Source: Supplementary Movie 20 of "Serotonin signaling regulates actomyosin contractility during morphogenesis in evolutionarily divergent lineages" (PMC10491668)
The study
The authors alter serotonin, its receptors 5HT2A and 5HT2B, and related genes in Drosophila embryos, and use a receptor-blocking drug in chick embryos, to ask what serotonin signalling does in early tissue movements.

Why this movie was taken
It belongs to the chick part. Embryos collected at stage XI on filter-paper rings were cultured on albumin/agarose medium at 37 °C and filmed with a ×5 objective. Left: control with solvent only (DMSO). Right: ritanserin, a 5HT2A/2B antagonist, at 50 µM; other experiments used 20 to 200 µM. Top row: brightfield, no fluorescent marker. Bottom row: black in the first frame, later short coloured lines; these are probably tissue trajectories computed by particle image velocimetry from the brightfield movie above (unlabelled; colour meaning not stated). Printed clock 00:00 to 14:54 (h:min), 150 frames, so about 6 min apart. Scale bar 500 µm. Embryo axes are not marked.

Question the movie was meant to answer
How does the tissue of the early chick embryo move and change shape over about 15 h, with and without the drug?

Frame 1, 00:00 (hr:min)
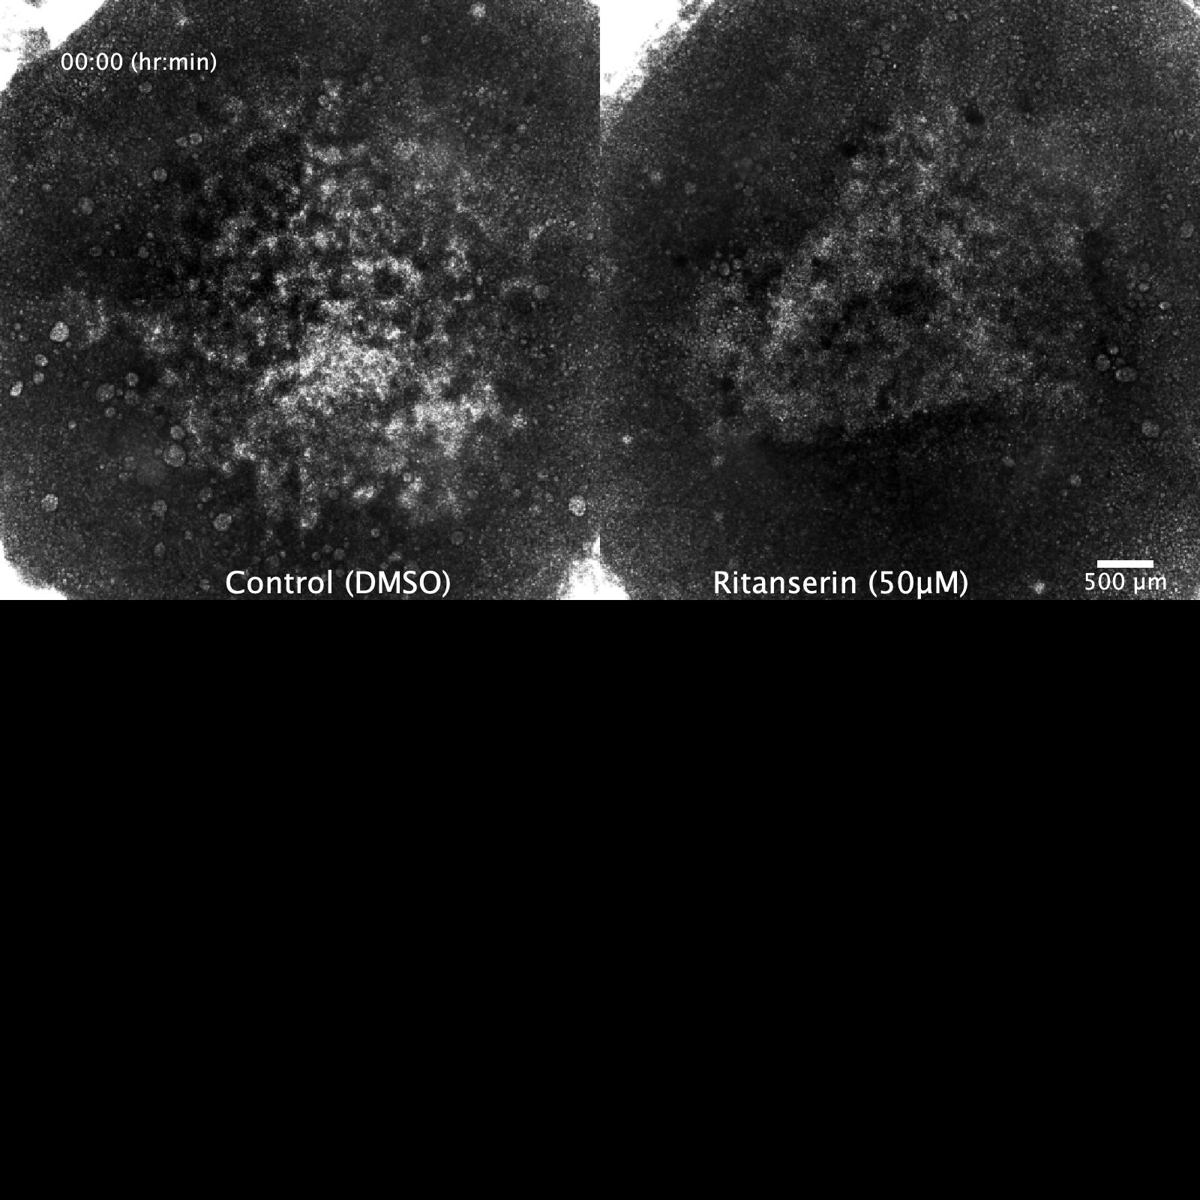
The system is the chick blastoderm around laying: a flat disc whose upper sheet, the epiblast, will form the whole embryo. Its thin centre, the area pellucida, passes more light than the yolk-laden area opaca around it. At stage XI the hypoblast is still assembling beneath the epiblast from islands of cells and a sheet spreading from the posterior edge. In other work, epiblast cells near that edge then contract myosin-rich junctions and intercalate, driving two counter-rotating "polonaise" flows that converge on the midline as the primitive streak forms (PMC7511600). 5HT2A and 5HT2B are G-protein-coupled receptors that can signal through Gq and Rho to myosin II, so ritanserin tests whether serotonin input supports this contractility and flow.

Both embryos look pre-streak: each has a mottled, translucent centre roughly 3–4 mm across and no axial thickening. The dark patches are probably hypoblast islands and yolky cells not yet shed, since brightfield contrast reflects thickness and yolk. A dark band borders one side of the treated embryo's pellucida, possibly the posterior margin, though the axis is unmarked. The two differ already, with the control more coarsely mottled, so later differences must be judged against each embryo's own start. No trajectories have accumulated, so motion is still unknown.

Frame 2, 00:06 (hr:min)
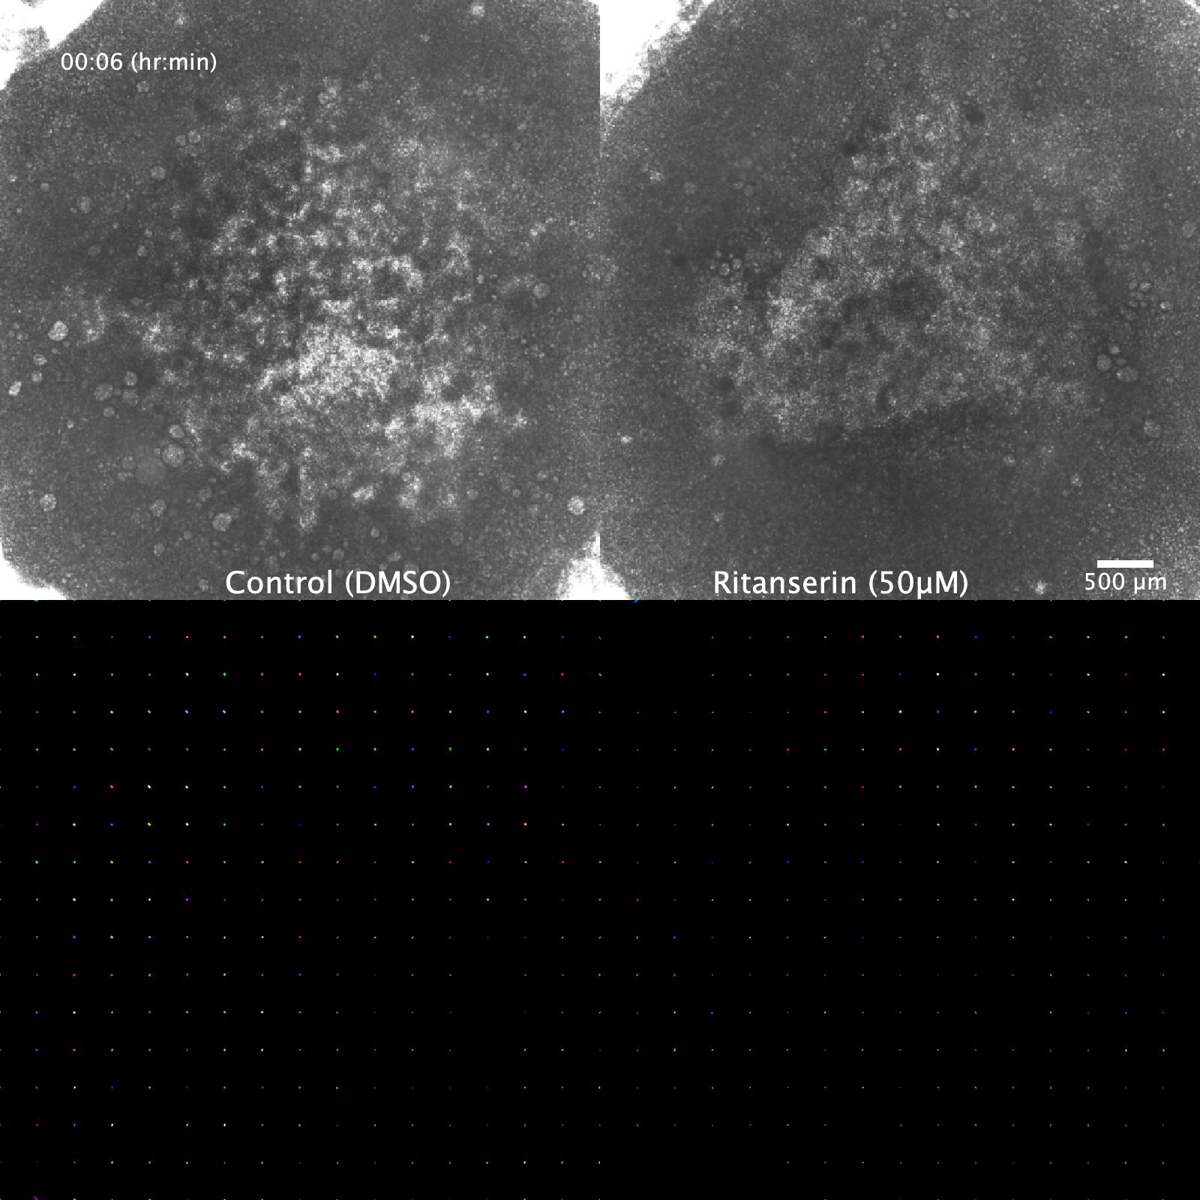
Neither blastoderm has visibly reorganised in these six minutes. The control's mottled centre, the treated embryo's dark marginal band and the yolky patches in each keep their shape and place, and no streak-like thickening has appeared. Both discs look paler, but evenly across pellucida and opaca, so this is an illumination or display change and not yolk clearing or tissue thinning.

The trajectories have only been seeded: each is still a dot on a grid about 330 µm apart, so tissue displacement is at most a few tens of micrometres. That is expected, since epiblast flows in other work run at roughly a micrometre per minute, and junction contraction and intercalation could be under way without showing here. A few yolky vesicles in the control's opaca shift by perhaps 10–20 µm, which may simply be the embryo settling on its ring. The near-stillness is shared by both embryos, so it says nothing yet about serotonin receptor blockade.

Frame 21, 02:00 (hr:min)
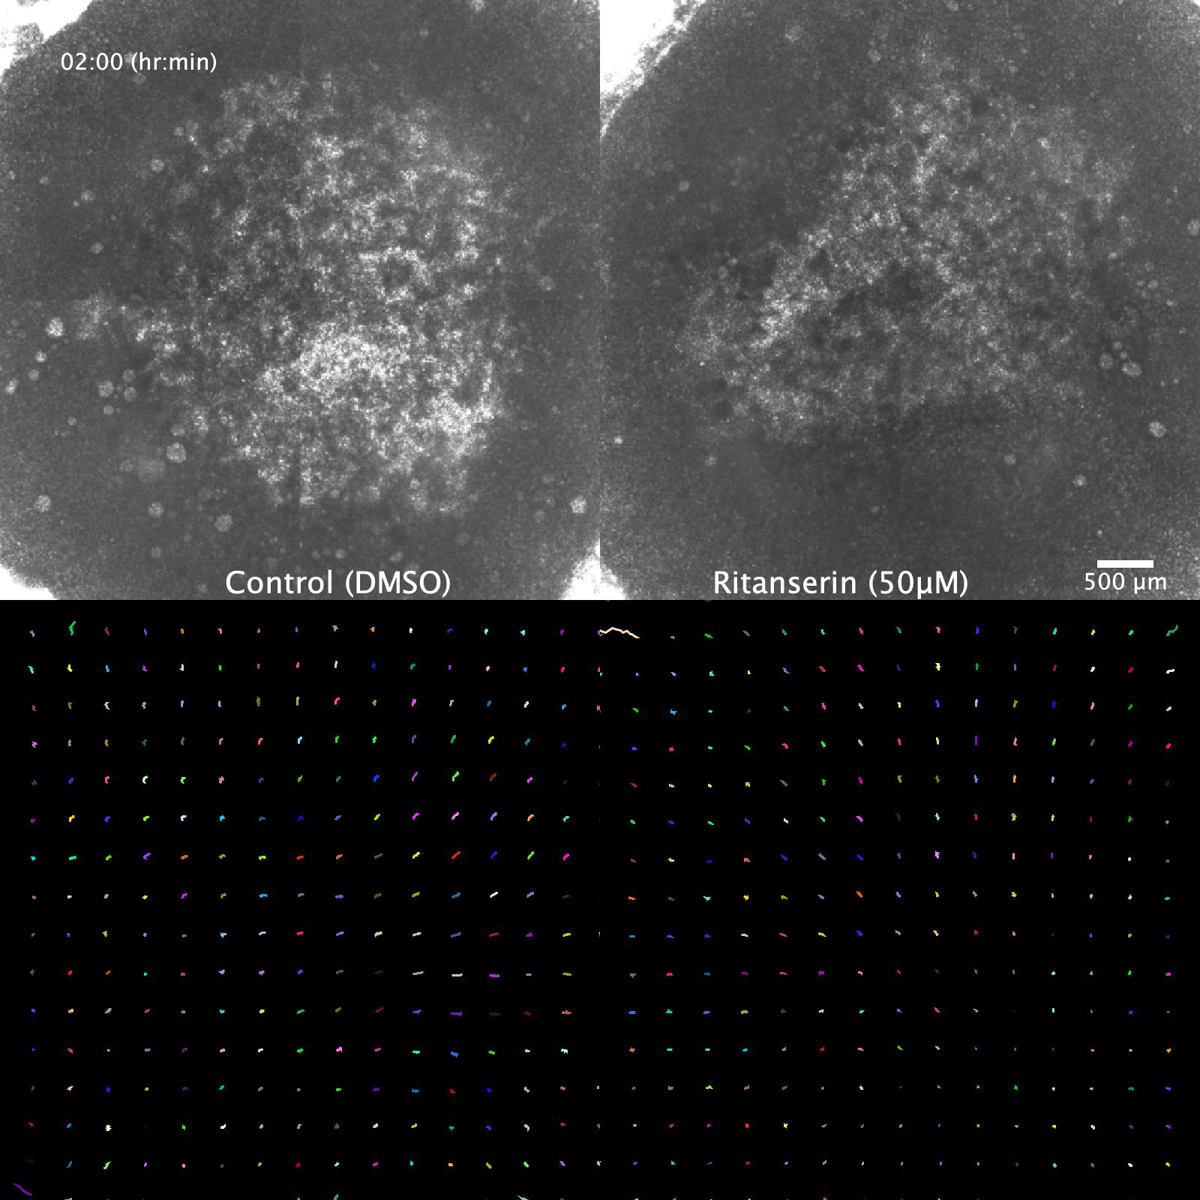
Both blastoderms are spreading and flattening, with no organised polonaise flow yet. Tissue near the edges has moved outward, shifting trajectory positions by about 40–60 µm on opposite sides in control and treated embryos alike, and peripheral yolky vesicles mostly agree. This probably reflects the disc relaxing on its ring plus marginal cells pulling it outward, as in other cultured blastoderms. The upper halves fan out most in the first 80 minutes or so. The paths later shorten and some hook, so motion probably slowed or turned while older segments dropped from the display.

The control's pellucida now has a smoother, sharper margin, and its coarse dark patches have broken into finer mottling, probably because hypoblast islands are flattening and merging and yolk is being lost. The treated mottling also becomes finer. Its dark marginal band softens only slightly and remains the darkest part of the rim, so it could still be the posterior margin.

The control retains longer paths, up to roughly 100 µm on one flank, but neither embryo shows paired vortices or a streak, so a drug effect remains uncertain.

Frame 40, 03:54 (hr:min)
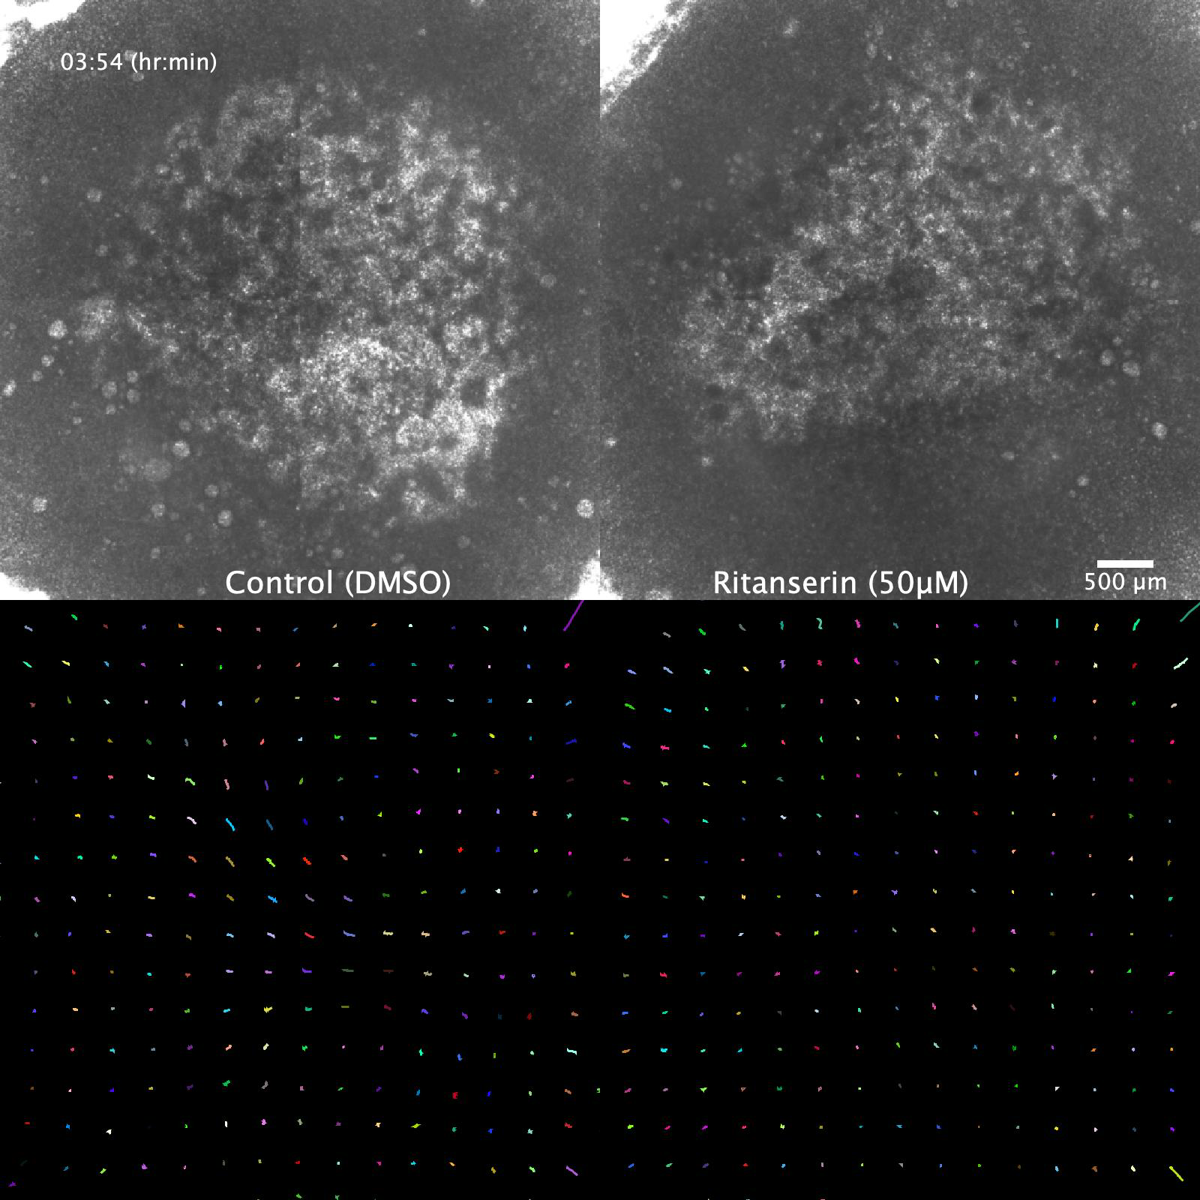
The control epiblast has begun a local, directed flow, while the treated blastoderm mostly keeps spreading at its rim. From about 03:00, control trajectories lengthen within one flank of the pellucida, reaching roughly 100–150 µm. They advance inward and bend along a shared arc toward the centre. Nearby yolky vesicles drift the same way, and the flow crosses an image-tile seam, so it is probably tissue motion; the seam does make the darkening of that flank unreliable. This is probably the start of polonaise flow driven by cell intercalation: the sheet already turns in opposite senses on the two sides of the new stream, at similar rates, although neither loop closes and no streak is visible.

In the treated embryo, one flank and the outer corners move outward by a few tens of micrometres while central paths stay near dots, with none of the control's opposed turning. That fits reduced contractile flow under receptor blockade, but a slower or younger embryo would look similar.

The control's dark patches become rounder and more distinct, including one near the pellucida margin, probably as hypoblast cells cluster, so the earlier fining of its mottling did not continue.

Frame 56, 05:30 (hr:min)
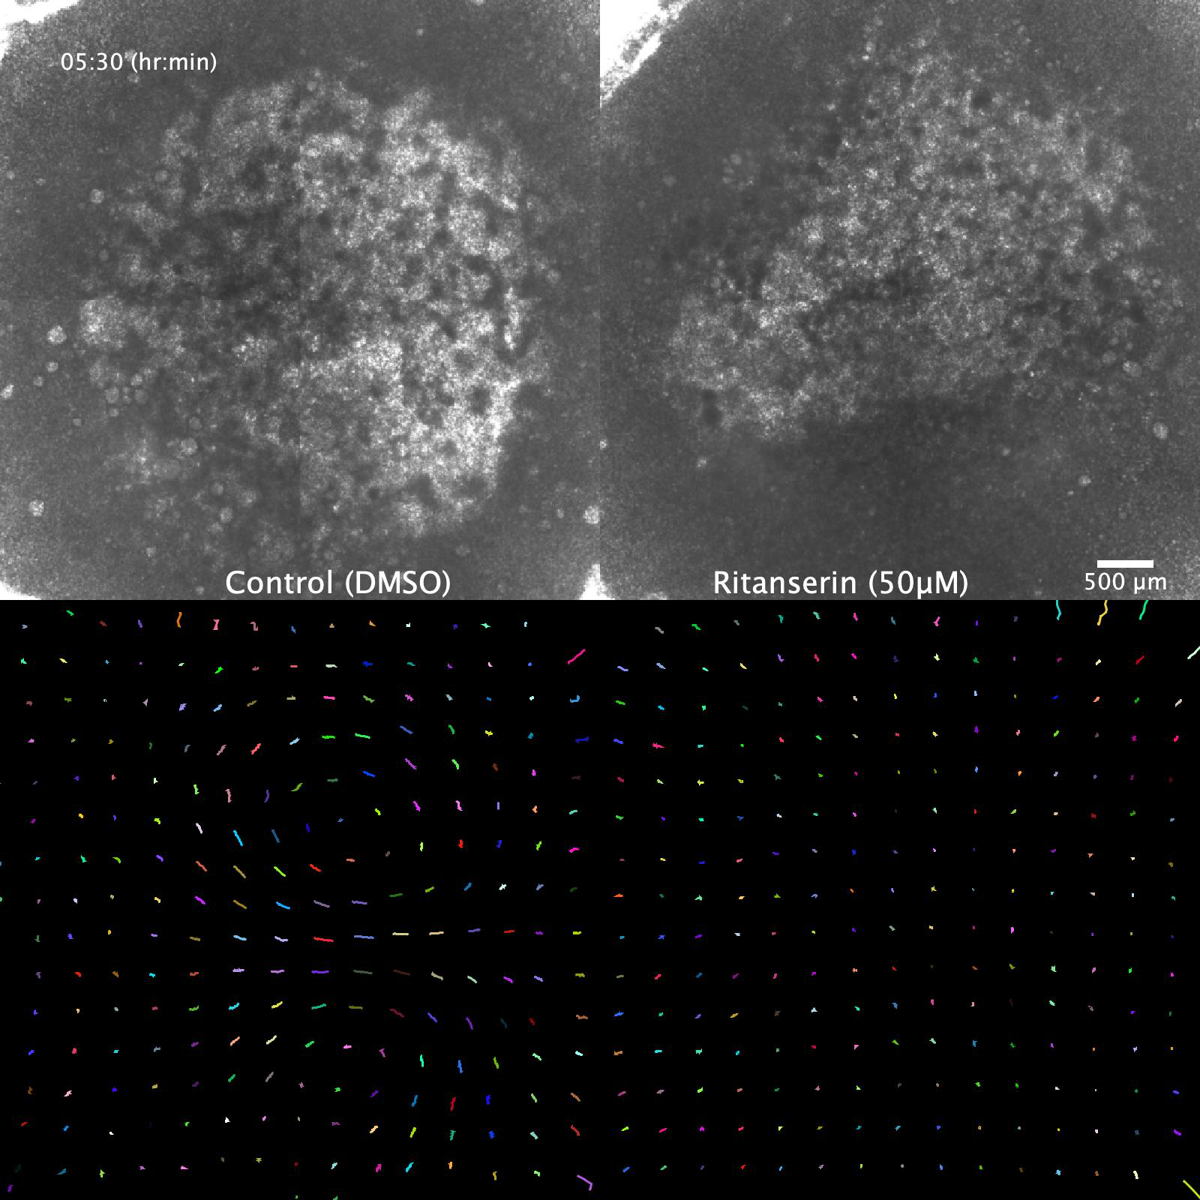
The control epiblast has now organised the paired polonaise flow, so the inward arc noted earlier was probably one limb of it. Trajectories of roughly 100–170 µm converge from that flank, stream across the middle of the pellucida and fan apart on the far side. The loop on one side closes first, by about 04:40, and its mirror-image partner becomes recognisable by about 05:00, though less complete. The flow's pattern suggests that the starting flank is posterior and the stream marks the future midline. In other chick work, myosin-driven intercalation there pulls the sheet inward, and lateral tissue circulates back to replace it. The darker posterior midline may be early streak thickening, but the tile seam still obscures this. The pellucida also widens and clears at its edges, probably through continued spreading.

The treated epiblast has no closed loops, and most of its motion is outward spreading at the rim. Tissue beside its dark marginal band, however, starts to creep into the pellucida, at roughly 0.2 µm/min and reaching about 0.5 µm/min by 05:30, against about 1 µm/min in the control's stream. This could be a weak onset of the same flow, with the band as its posterior margin. It fits impaired force generation, although developmental delay or drug toxicity remains possible.

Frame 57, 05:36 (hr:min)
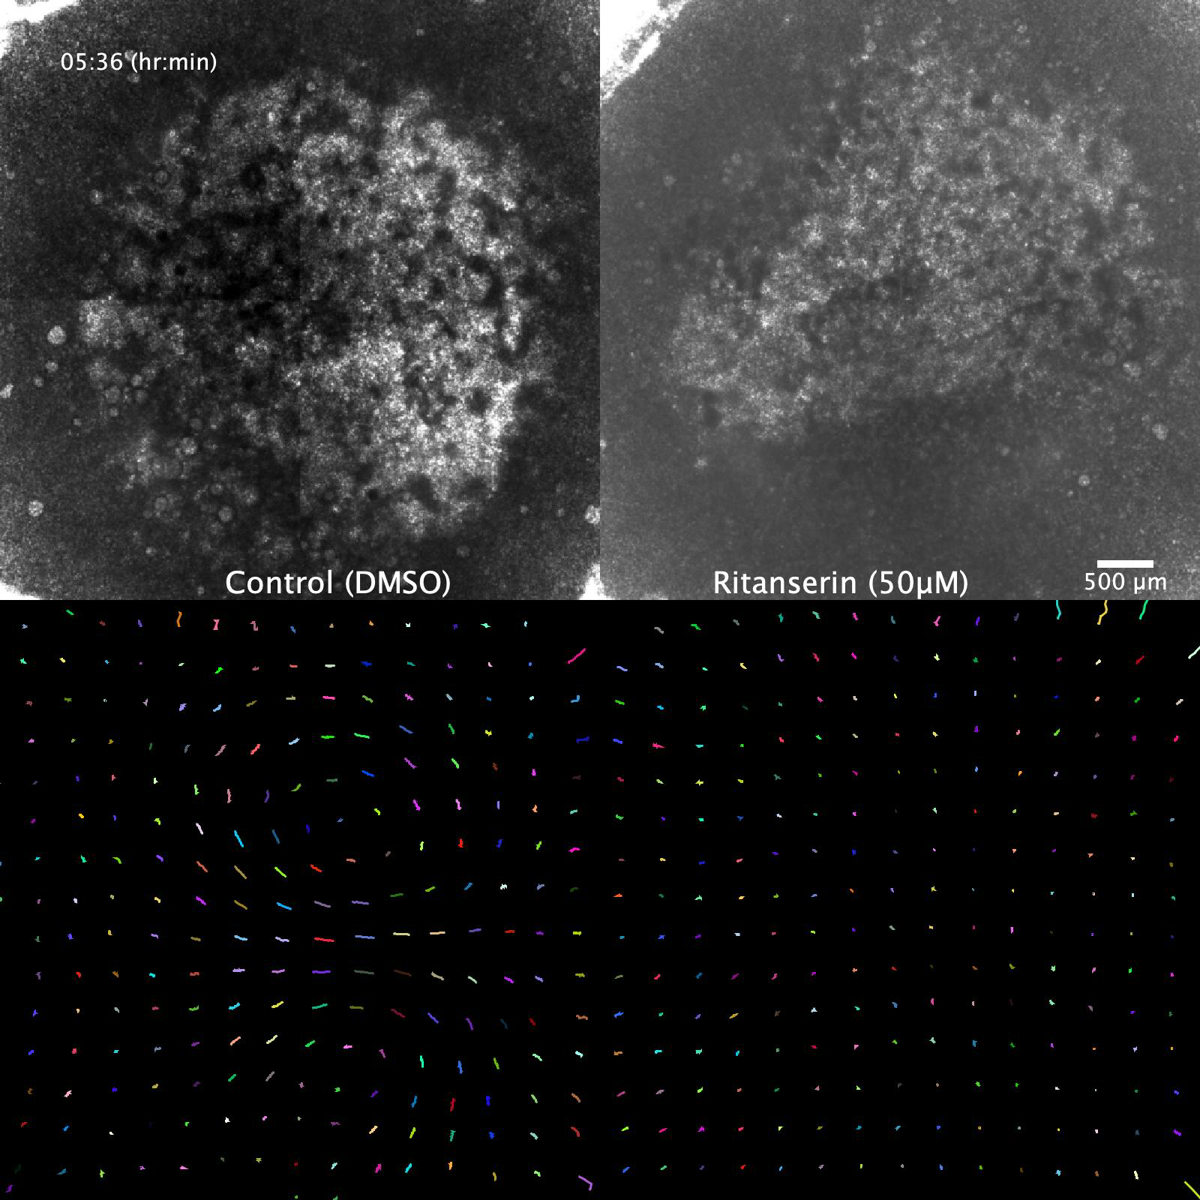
The control epiblast keeps its paired flow without visibly reorganising. Its trajectories still converge from the presumed posterior flank, run along the midline and turn outward on the far side, with almost the same lengths and directions. At the roughly micrometre-per-minute speeds reported for chick epiblast, cells would move only several micrometres in this interval, so intercalation could well be continuing underneath. The retained paths mainly record earlier motion and cannot show a brief change in speed.

The control darkens abruptly across both pellucida and opaca while its patches and vesicles hold their places, so this is a brightness and contrast change rather than thickening or cell death. The deeper shadow on the posterior flank still breaks sharply at the tile seams, so it adds no evidence for a streak.

The treated epiblast still has short central paths and no closed loops. Its slow creep from the dark band into the pellucida is too small to resolve in six minutes, so the difference between the embryos persists, but its cause is no clearer.

